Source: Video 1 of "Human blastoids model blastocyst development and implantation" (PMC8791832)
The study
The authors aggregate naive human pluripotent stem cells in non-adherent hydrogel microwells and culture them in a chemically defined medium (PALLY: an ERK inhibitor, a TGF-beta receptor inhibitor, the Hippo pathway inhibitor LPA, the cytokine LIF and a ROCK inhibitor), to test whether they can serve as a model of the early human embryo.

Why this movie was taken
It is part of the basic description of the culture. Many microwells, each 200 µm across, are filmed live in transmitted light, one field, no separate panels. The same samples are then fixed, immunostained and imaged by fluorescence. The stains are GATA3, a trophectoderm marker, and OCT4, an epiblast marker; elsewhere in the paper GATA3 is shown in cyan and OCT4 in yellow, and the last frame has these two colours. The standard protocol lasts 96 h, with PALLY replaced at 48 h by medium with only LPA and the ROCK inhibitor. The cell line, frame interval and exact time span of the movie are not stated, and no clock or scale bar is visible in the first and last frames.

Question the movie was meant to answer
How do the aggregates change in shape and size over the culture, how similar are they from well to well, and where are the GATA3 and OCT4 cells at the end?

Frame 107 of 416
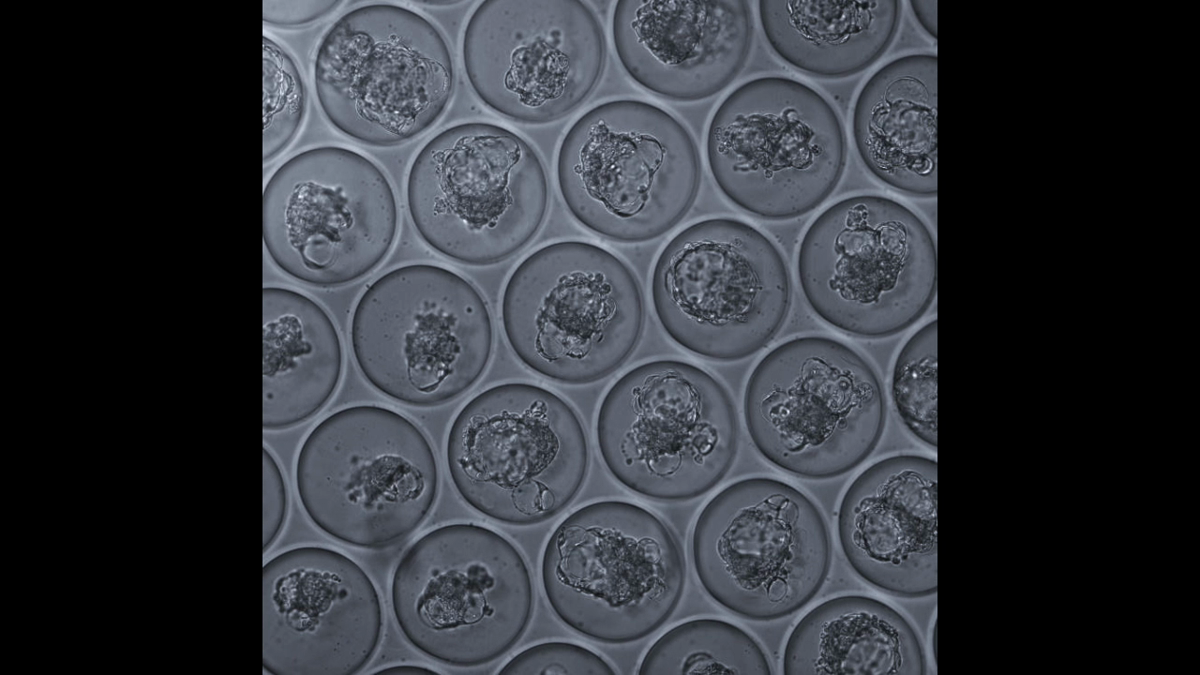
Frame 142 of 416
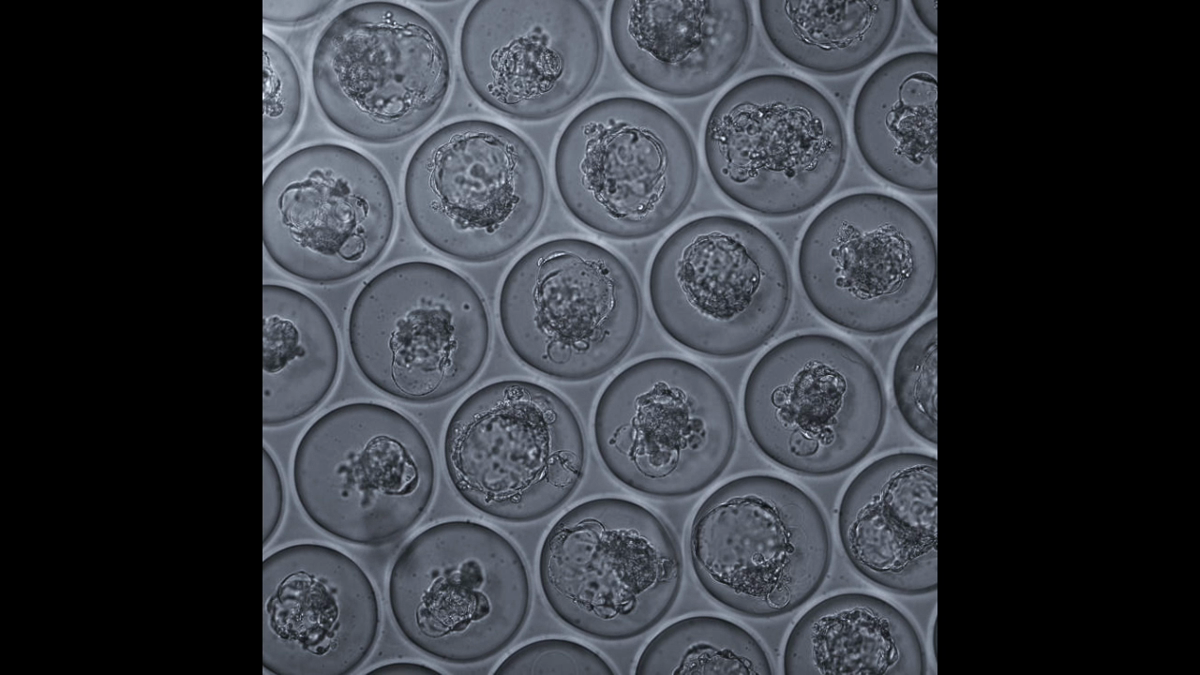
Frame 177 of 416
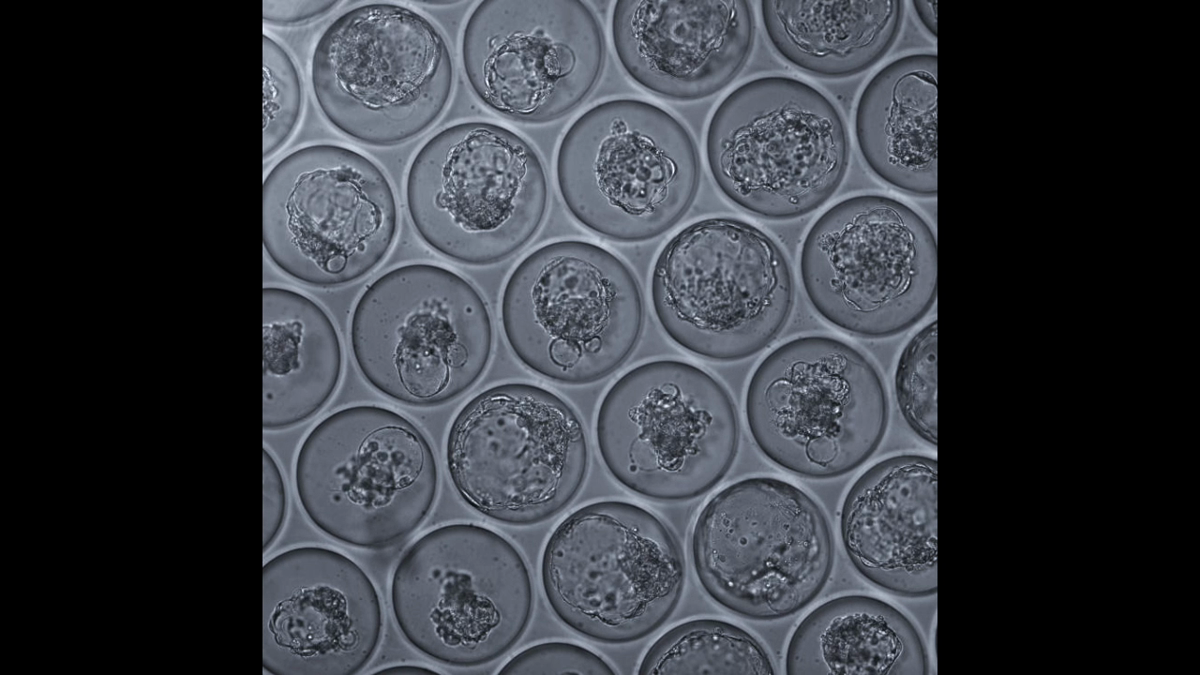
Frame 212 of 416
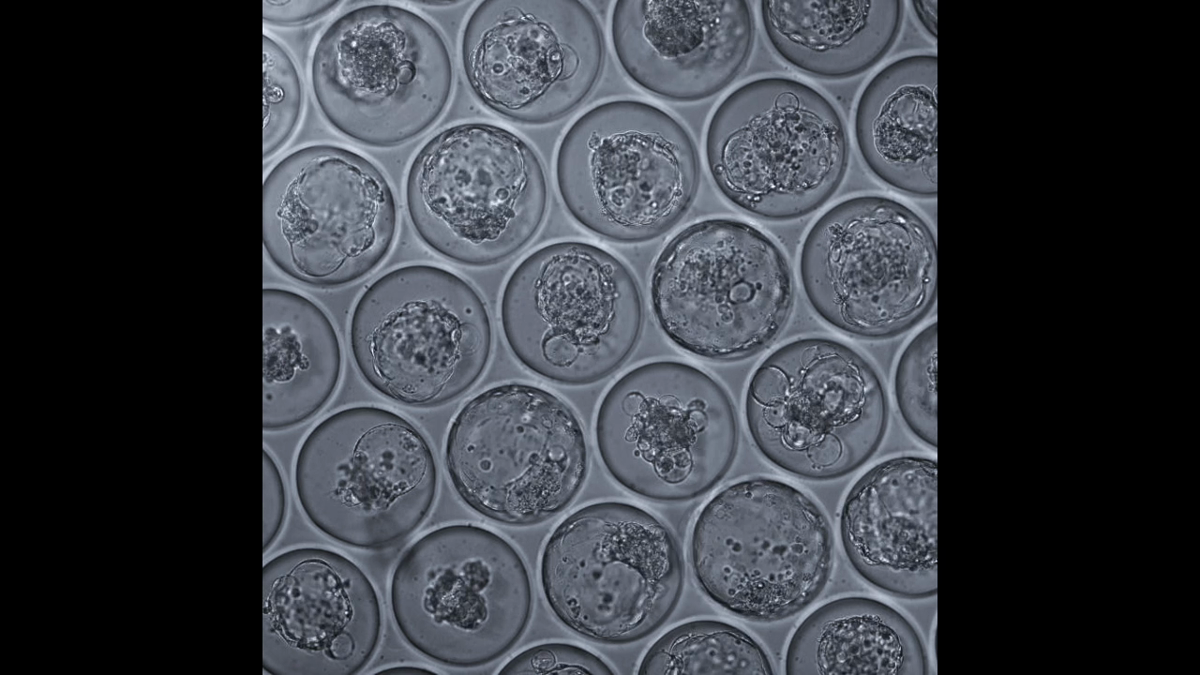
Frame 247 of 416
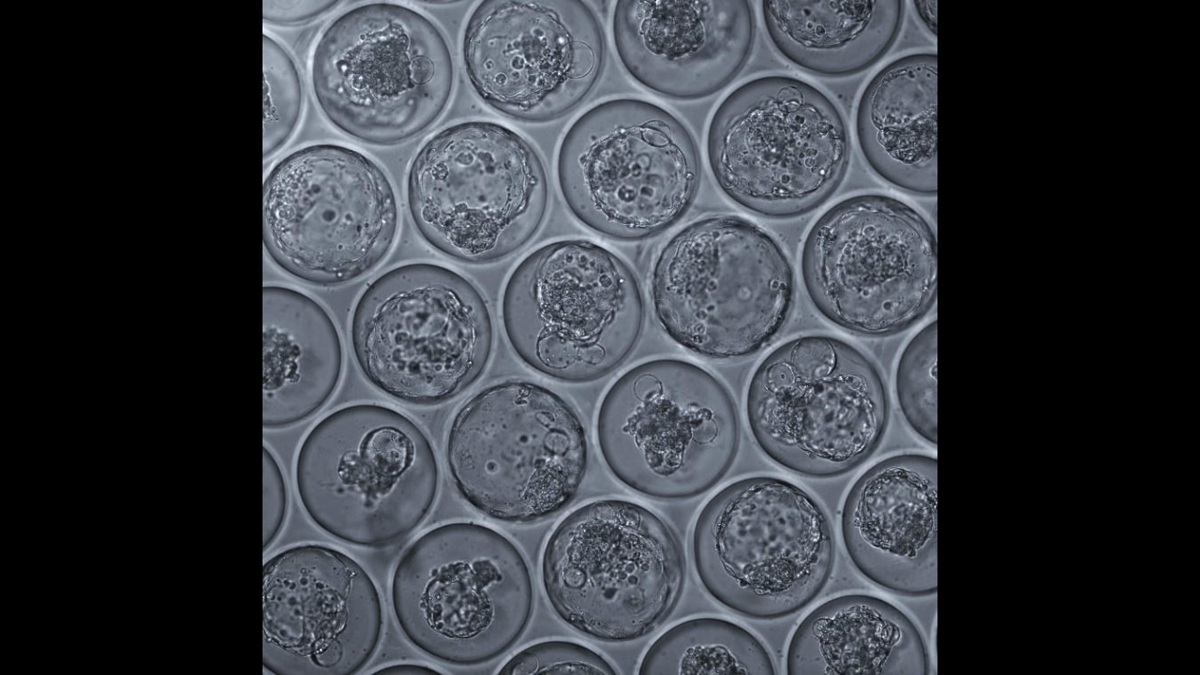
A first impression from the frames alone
A side vesicle may be built into the main wall instead of being a dead end. In this well a round, thin-walled vesicle appears outside a late-starting clump (about frames 97-161) and looks smaller around frames 169-177. A larger thin-walled compartment then occupies the same side (about frames 193-217). The dividing wall is gone by about frame 225, and one cavity fills the well by frame 247. External vesicles may therefore be a stage in wall growth: a few cells inflate alone, then splice their lumen into the main one. Lumen merging is known in embryos, but recruitment of an outside vesicle would be a different route. It is inference that the vesicle and the later compartment are the same structure.

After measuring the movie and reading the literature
Outer bubble probably joins one blastoid's cavity
In one of 14 human blastoids (stem-cell models of the early embryo) followed, a bubble on the outside filled, collapsed and refilled, and a side chamber in the same place then lost the wall dividing it from the main cavity, whereas bubbles on at least five stayed outside for as long as they were followed.

Two tests that would prove this, a 3D membrane label and dye placed in the vesicle, cannot be run on this movie. One test run on a second well came out against a measured repeat.

The reported images are there, in 1 of 14 wells followed. A round, thin-walled vesicle swells outside a late-starting clump to about 53 µm by frame 127, collapses within one acquired picture (129-132), refills at the same place to about 44 µm by 162, and shrinks again by 177-180. During the collapse the whole aggregate changes only from 161 to 152 µm, so the vesicle behaves like a separately sealed cavity. From 182 to 205 a wide compartment fills the same side behind a septum. Septum contrast falls from 7.5 to about 2.9, the level of the neighbouring fluid, by about frame 227. The outer wall falls less, 7.8 to 6.4. It does weaken, so focus may contribute.

The likeliest reading, at about 55%, is that a sealed surface cavity widened, shared a wall with the main cavity and merged with it. Its identity across frame 182, where the shape changes within one picture, and the joining of the fluids are inferred. The main rival, about 30%, is that the vesicle collapsed and the neighbouring wall lifted instead.

The wider idea, that outside vesicles are a stage in wall growth, is not supported. At least 5 of 14 wells keep an outside vesicle for as long as they were viewed. Five other wells show clear-looking (1) or possible (4) merging, but of broad caps, not round outer vesicles. In the best of these the inner wall looks lost by eye, yet its measured contrast did not fall. No cause was tested.

Little is new in kind. The source paper states that the cavity forms by apparent coalescence of multiple fluid-filled cavities, and Extended Data Fig. 6l shows, at 60 h, a cell-ringed cavity bulging outside the aggregate. It also reports inflation-deflation cycles of whole cavities; Fig. 3 counts cavitation but not merging. Lumens merge in mouse embryos, in human stem-cell cysts and in other organoids. What remains is a time course of one outer vesicle and its contrast with persistent ones. Video 2 is too coarse to test either.

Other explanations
1. The vesicle collapsed for good at about 180-182 and a new compartment arose by the neighbouring wall lifting (about 30%; the first reader's refuting case). For: the 182 picture is crumpled and the 185 outline reaches the right-hand wall. Against: same position beside the cluster, size continuous over 180-190, and it had refilled once before.
2. The septum left the focal plane or rotated away without opening (about 20%, can combine with 1). For: one focal plane, slow rotation, outer wall contrast also falls (-0.67), strand persisting to 245. Against: septum falls to background while the outer wall stays about twice the septum's value; the outer notch smooths out.
3. A membrane bleb or swollen dying cell (about 5%). For: many small round bodies nearby. Against: ~50 µm size, thick crescent in the wall, refilling, and the published 60 h section of a bulging cavity ringed by nuclei.
4. Video artefact: repeated pictures accounted for; the fading spans many distinct pictures and precedes the abrupt change at 245-247.

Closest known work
Nearest: PMC8791832 (source, opened): same system; coalescence of several cavities stated, and a bulging outside cavity shown fixed at 60 h. Left as new: a time course of one outer vesicle (collapse, refilling, probable merging; 1 well) and the fact that at least 5 of 14 wells keep outside vesicles.
PMC13287814 (opened, passages): DMSO-treated human naive stem cells; microlumens grow, coalesce and form cysts; differs in scale and in being gaps between cells.
PMC6912163 (opened, passages): mouse embryo; microlumens merge with the main lumen; internal route.
PMC12238380 (opened, passages): MDCK, pancreatic and epiblast organoids; several lumens fuse to one, by pressure in two systems and cell motion in the third; inflation triggers fusion; not blastoids.
PMC8189436 (opened, passages): blastoids, multiple cysts at high seeding; no merging described there.
PMC10803796 (opened, passages): no cavity coalescence in the passages read.
PMC8445475 (abstract only): theory of lumen coarsening.

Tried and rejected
Automatic circle fitting: failed its control (blank background 18-23 against 18-40 for the vesicle; sizes jumped between neighbouring pictures), so hand readings are used.
Fixed-column septum contrast: noisy; replaced by the path-following measure with positive and negative controls.
The same measure on the second merging well (569,308): inner wall did not fall; does not confirm the repeat.
Aggregate size to time the merge: smooth and saturated, uninformative.
Base-to-width ratio as predictor of fate: not scored; too few clear cases, and the target was fairly narrow-based at 147.
Well (513,450): first crop off centre, redone; its narrow-necked vesicle vanishes around 162-167 without visible merging, fate undecided.

